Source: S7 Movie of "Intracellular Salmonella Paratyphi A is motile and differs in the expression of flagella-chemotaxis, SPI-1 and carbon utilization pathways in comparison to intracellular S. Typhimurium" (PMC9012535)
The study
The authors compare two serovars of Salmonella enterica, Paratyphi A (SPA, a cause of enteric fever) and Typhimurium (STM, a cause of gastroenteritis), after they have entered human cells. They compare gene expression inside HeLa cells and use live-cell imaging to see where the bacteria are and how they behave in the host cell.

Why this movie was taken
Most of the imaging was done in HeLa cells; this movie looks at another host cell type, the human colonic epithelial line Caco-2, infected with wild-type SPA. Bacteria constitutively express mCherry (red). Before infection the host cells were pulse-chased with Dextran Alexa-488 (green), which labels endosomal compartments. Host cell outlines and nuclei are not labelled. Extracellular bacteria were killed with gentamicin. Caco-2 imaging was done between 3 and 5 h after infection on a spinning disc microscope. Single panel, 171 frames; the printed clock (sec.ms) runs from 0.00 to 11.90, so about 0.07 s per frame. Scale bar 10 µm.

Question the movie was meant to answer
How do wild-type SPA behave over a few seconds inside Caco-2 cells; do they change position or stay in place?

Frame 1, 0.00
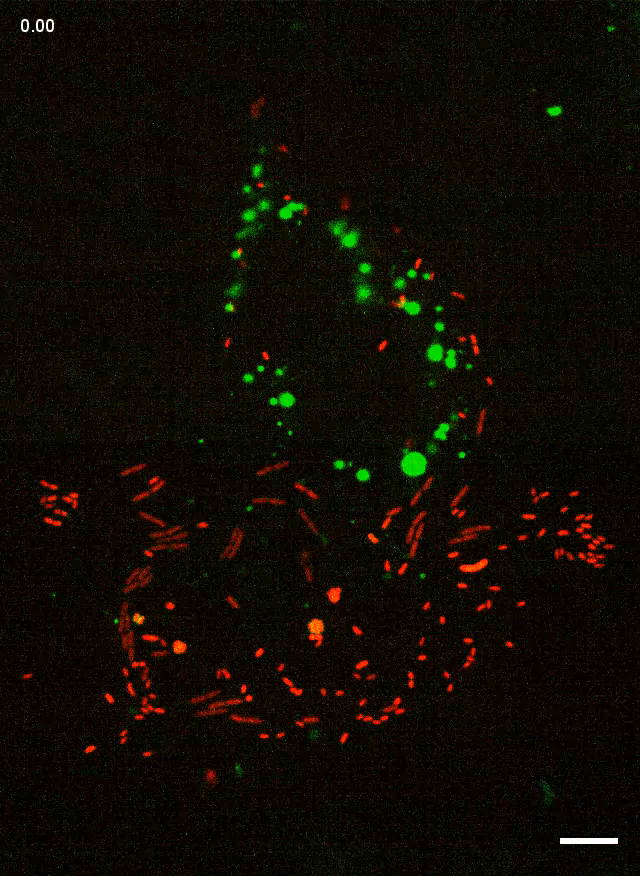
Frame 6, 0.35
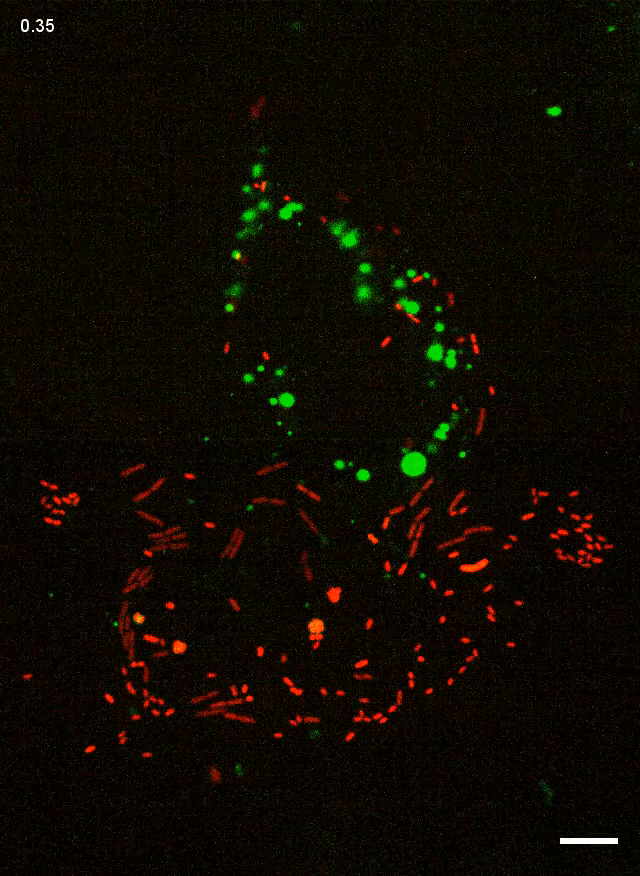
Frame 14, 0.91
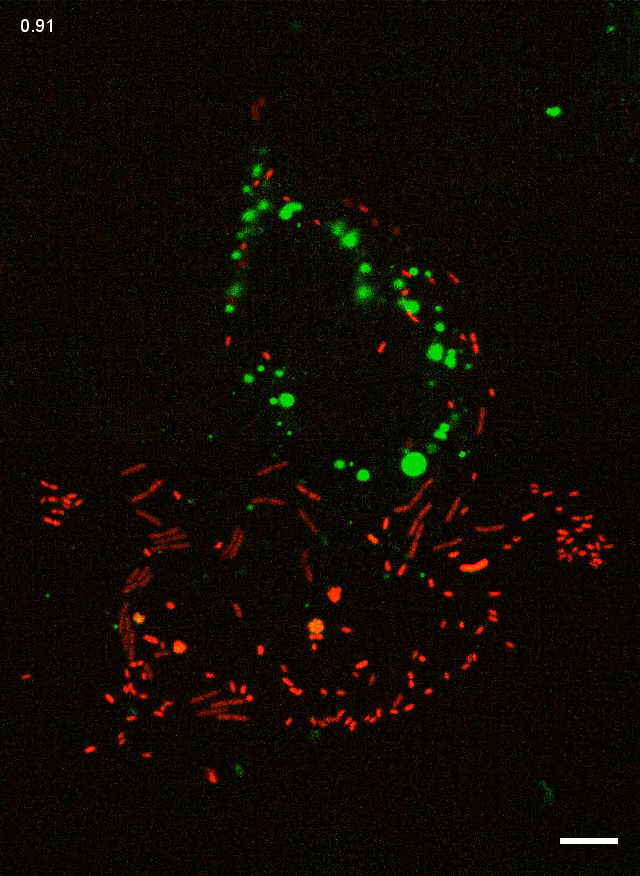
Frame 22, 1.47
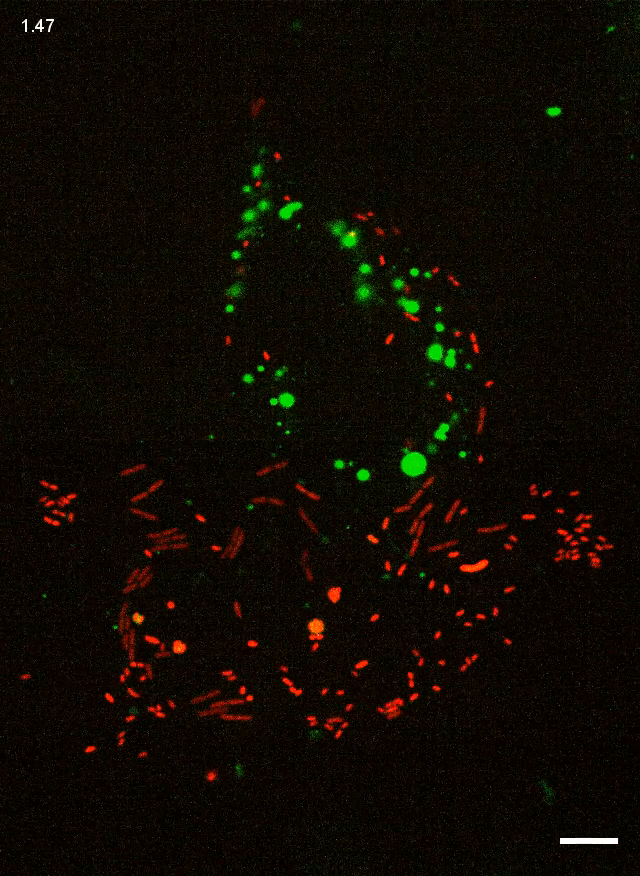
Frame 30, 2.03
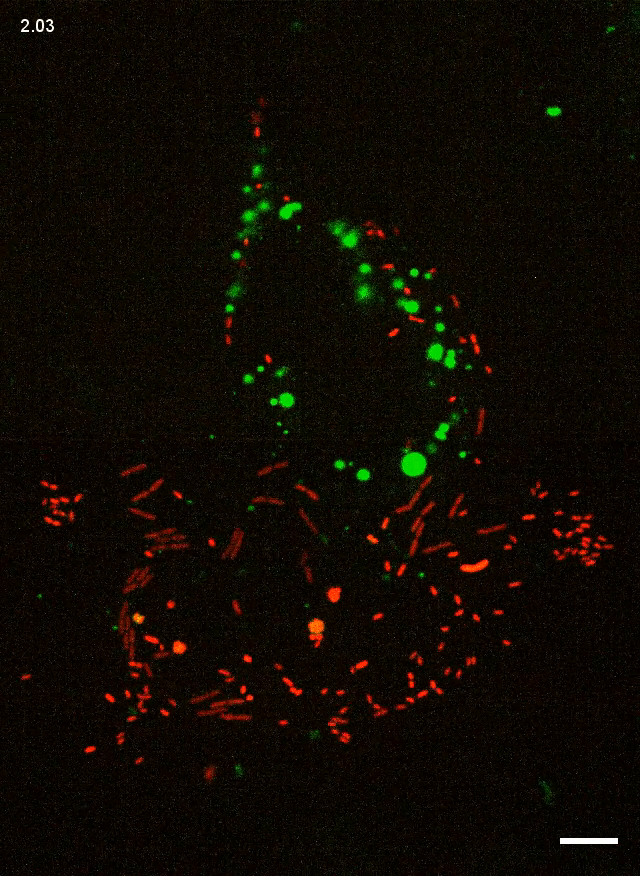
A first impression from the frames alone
A motile bacterium circles one small ring for the whole recording and reverses on it. Other short rods run several micrometres and change course. This one stays on one small circle for about 12 s, always lying along it, stalling and going back around it. Free swimmers curving near a surface usually keep one handedness and drift, so a fixed centre with reversals suggests a physical wall. It could be a motile Salmonella inside a spacious vacuole that has not received Dextran, or a cytosolic cell circling an unlabelled round organelle. If it is a vacuole, motility alone would not show that a bacterium is cytosolic, which matters for how movement is read in this study.

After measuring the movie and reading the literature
A swimming Salmonella held on one tiny ring
In one Caco-2 recording, one Paratyphi A bacterium swims back and forth along a fixed 2.8-micrometre circle for all 12 seconds, as if held by a round wall that cannot be seen; whether that wall is a vacuole was not tested.

What cannot be tested comes first. No membrane, LAMP1 or z data accompany this movie, so what confines the bacterium is inference. The claim rests on 1 bacterium in 1 movie.

Most short bacteria here sit still or run several micrometres. One does neither. From first frame to last, a single rod stays on a circle 2.8 um across and shuttles along it. Segmentation finds one object there in 171 of 171 frames; its distance from the centre is 1.41 +/- 0.08 um, the centre stays within about 0.3 um, and the body usually lies along the circle (median deviation 5.6 degrees). It covers 4.65 turns but ends 0.64 turn from its start, with about 14 reversals; only one run exceeds a lap. The observation holds, with "circling" better read as shuttling.

The motion is powered. Velocity persists over several frames, and one five-frame sweep of 5.1 um was reached in none of 5,000 Brownian simulations. A tethered cell would not lie tangentially at this radius; a near-surface swimmer would keep one sense and drift. A fixed boundary is the best inference.

Its identity is open. Green signal inside the ring is close to background, so any vacuole there did not receive the Dextran loaded 16 h before infection. Support comes from the U937 movie, where bacteria move along the rims of round vacuoles, about 3 of 11 inspected being clearly hollow. E. coli in small round wells also follows the wall at about 5 um/s, though that strain does not reverse. One measurement cuts the other way: this rod stays in focus (intensity CV 5%), whereas signal in four U937 vacuoles varies by 23-32%. The compartment must then be flat, or the rod skirts an object in a thin layer of cytosol. I give a vacuole 45%, a cytosolic cell around an unlabelled body 32%, an extracellular pocket 12%.

The paper mentions Caco-2 motility in one sentence without analysing the compartment, and itself concludes that U937 motility is in spacious phagosomes. Its HeLa scoring and epithelial model show only cytosolic swimmers. Vacuolar swimming by this bacterium is thus already in print for macrophage-like cells; what is left is a possible single case in an epithelial line. No equal ring was found in S1, S4 or S8; S5 and S6 were too coarse, S2 and S3 unopened. A membrane label, a cytosol-access reporter and z-stacks would decide.

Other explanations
Cytosolic cell circling an unlabelled round body (lipid droplet, vacuole), about 32%. For: planar ring, centre never covered, many freely moving rods in the same movie. Against: an obstacle alone does not stop outward escape, and none occurred in 171 frames; an outer wall or attraction is also needed.
Extracellular bacterium in a pit or pocket under or between cells, about 12%. For: host outlines are unlabelled. Against: gentamicin; nothing direct.
Free near-surface circling, about 4%. Against: fixed centre, both directions.
Tethered rotation, about 3%. Against: axis is tangential, and the radius of 1.41 um exceeds half the apparent body length (0.83 um).
Brownian non-swimmer in a vacuole, about 2%. Against: persistent velocity, empty middle.
Swapped rods, splicing or drift, about 1%. Against: one object per frame, fixed centre, no repeated frames.

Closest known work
PMC9012535 (source, opened): nearest. SPA motility inside spacious phagosomes of U937. Same: motile SPA confined in round compartments. Differs: macrophage-like cells, often Dextran-associated, several bacteria per vacuole. Left as new: a single planar shuttler in an epithelial line, compartment unproven.
PMC11753501 (opened): single E. coli in circular microwells follows the wall and slows in narrow wells. Differs: wells of 5 um or more, and a delta-cheA strain that runs almost only clockwise, whereas this cell reverses.
PMC7580998 (opened): Listeria in roomy vacuoles of epithelial cells, Caco-2 included. Differs: no swimming inside them in the passages read; cytosolic bacteria are said to move much faster than those in these vacuoles.
PMC12561990 (opened): no match for the searched words intracellular motility, vacuole or cytosol.
PMC3374820, PMC5632677 (not opened; abstracts only): vacuolar and cytosolic Salmonella populations, no swimming mentioned in the part shown.

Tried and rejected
Search for closed patches with mobile rods: the first run gave no output; the second found this ring in S7 and also picked up several of the hand-chosen S8 vacuoles, which shows it can find a visible case. The 3 other S7 hits are a dim out-of-focus rod, several jostling rods, and a wandering rod that leaves; S1 and S4 hits are passing, jostling or slow rods or splice remnants, none a ring. For the S1 LifeAct hit the edge test is void because its radius exceeded the crop. Rejected: Brownian diffusion, rod exchange and centre drift. A Dextran lumen was sought and not found. First S8 vacuole crops had wrong coordinates and were redone. Handedness in a second cell, z-position and flagellin dependence in Caco-2 could not be tested with these files.

